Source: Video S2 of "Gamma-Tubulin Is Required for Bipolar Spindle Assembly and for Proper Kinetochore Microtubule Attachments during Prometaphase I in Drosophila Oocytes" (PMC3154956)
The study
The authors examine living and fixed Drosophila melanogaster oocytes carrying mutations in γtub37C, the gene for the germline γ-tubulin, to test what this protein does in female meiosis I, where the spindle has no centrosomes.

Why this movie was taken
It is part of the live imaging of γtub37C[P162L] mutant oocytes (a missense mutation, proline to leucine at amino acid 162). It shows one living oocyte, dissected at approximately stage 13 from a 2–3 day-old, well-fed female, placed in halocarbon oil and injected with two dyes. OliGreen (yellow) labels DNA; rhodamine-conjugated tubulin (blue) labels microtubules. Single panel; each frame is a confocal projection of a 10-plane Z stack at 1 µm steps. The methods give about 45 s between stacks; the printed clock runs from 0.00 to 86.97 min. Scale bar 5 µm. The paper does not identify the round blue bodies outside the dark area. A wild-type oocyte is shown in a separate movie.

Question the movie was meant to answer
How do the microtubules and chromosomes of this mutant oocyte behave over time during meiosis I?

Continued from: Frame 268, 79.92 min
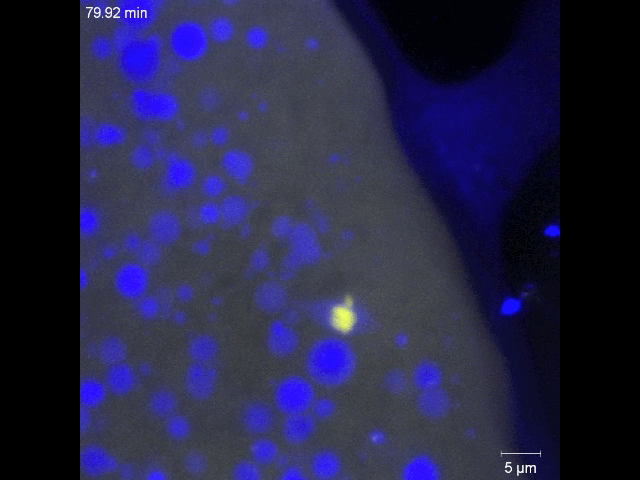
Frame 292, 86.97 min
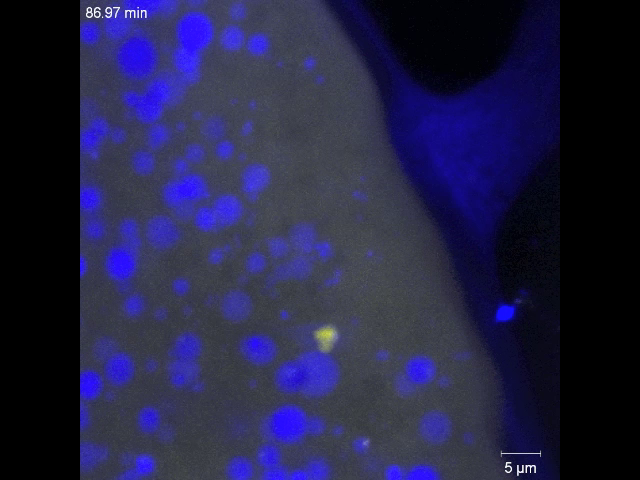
The P162L oocyte's stray finger disappears into the chromosome mass, while chromosomes and spindle fade together. The finger shortens by 81.7 min and by 83.5 min is only a corner of a wedge-shaped block, so this bivalent or arm has probably joined the rest. By 87 min the mass is about 3 µm across with three blunt lobes. Total OliGreen signal falls steadily from about 80 min to less than half by 87 min, and rhodamine-tubulin declines on both sides of the chromosomes over the same minutes, leaving only a faint trace. Because the two dyes fade in parallel while cytoplasmic tubulin signal stays level, the structure is probably leaving the imaged stack; polymer loss cannot be excluded, but bleaching alone is unlikely. Most of the roughly 3 µm displacement follows neighbouring granules.

No anaphase has been visible over 87 minutes. None would be expected yet, since in other Drosophila oocytes metaphase I is estimated to begin about 2 h after envelope breakdown (PMC6719438) and then arrests. This mutant assembles a bipolar spindle and keeps it, but one pole is usually poorly focused, the axis swings, and alignment comes and goes. That fits a role for γTub37C in stabilising the spindle; one oocyte cannot establish it.

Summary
A Drosophila oocyte builds its meiosis I spindle without centrosomes: the nuclear envelope breaks down, tubulin reaches the chromosomes, and microtubules assemble around them, to be bundled by motors and crosslinkers. In this γtub37C[P162L] oocyte, the nucleus held about half the cytoplasmic tubulin signal at 0 min. Its boundary buckled from about 2.6 min, tubulin was level with the cytoplasm by 7.5 min, and the nuclear edge was lost by about 11 min. The compact karyosome left view, then reappeared with microtubules by 15.5-16.3 min. A multipolar array at 17.9 min became bipolar by 19.7-20.5 min. The chromosomes formed an equatorial band at 31.5-33.3 min, resolved into groups in a 7 µm row by 36.8 min, and turned about 25° with the spindle and back between 37 and 48 min. At 52-57 min they became disordered rods displaced toward one pole, within a spindle that stayed bipolar but lopsided. From about 51 to 79 min the spindle turned some 75°, from roughly parallel to the cortex to steeply across it, and the chromosomes reformed a row and then a compact block. Both dyes faded together after 80 min. No anaphase was visible.

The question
The movie answers this partly. In this mutant oocyte, microtubules assemble against the chromosomes (15.5-17.9 min) and form a bipolar spindle (20.5 min) that persists for about an hour. Its poles are rarely focused together: one half splits or blunts (21.4, 26.3, 34-37, 53-72 min) and the axis swings. Chromosomes align (33.3 min), spread into groups across the equator (36.8 min), lose alignment (55.3 min), then regroup (60.6-80 min), without reaching poles. Thus bipolarity is attainable, but stable alignment, orientation and pole focus are not. In the paper's wild-type movie, which starts with the spindle already built, the chromosomes remain one mass 3-4 µm across between two tapered poles for about 78 min, with little turning. That contrast supports a mutant effect, but the two oocytes may differ in stage. The two other P162L movies show frayed or dissolving spindles, so the outcome varies. Another γTub37C allele also forms bipolar spindles, many with split or frayed poles (PMC3022845). Assembly onset fell while the chromosomes were largely out of view, and tilt or focus may explain some changes, especially the final fading. Residual γTub37C activity remains possible. The absence of anaphase is uninformative, since metaphase I is estimated to begin about 2 h after envelope breakdown (PMC6719438).

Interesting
1. Tubulin equalises across the nuclear boundary by 7.5 min, whereas the diffuse OliGreen background reaches half its outside level only at about 9-10 min and large granules appear by about 11 min. The envelope may first leak, then tear. I am confident of the order, less of the mechanism. Sized fluorescent dextrans plus a membrane or nuclear-pore marker would test it.

2. The spindle turns about 25° and back (37-48 min), the chromosomes travel 5-6 µm while one half stretches and the other shortens (48-55 min), and the whole spindle then turns about 75° (51-79 min). Granules show no matching movement. Unequal microtubule forces may drive this. Confidence is high for the movement and low for the cause. Tracking granules in three dimensions would separate flow from spindle movement; local microtubule ablation would test the forces.

3. Chromosomes compact between 66 and 80 min, reaching about the size of the wild-type mass. In other Drosophila oocytes, chromosomes that moved apart in prometaphase congress into one mass before metaphase arrest (PMC2615114), so this may be normal progression that the mutant completes late, rather than a result of microtubule loss. Confidence is low, because rotation could foreshorten the row. Marked individual chromosomes with deeper volumetric imaging, in stage-matched wild type and mutant, would test it.

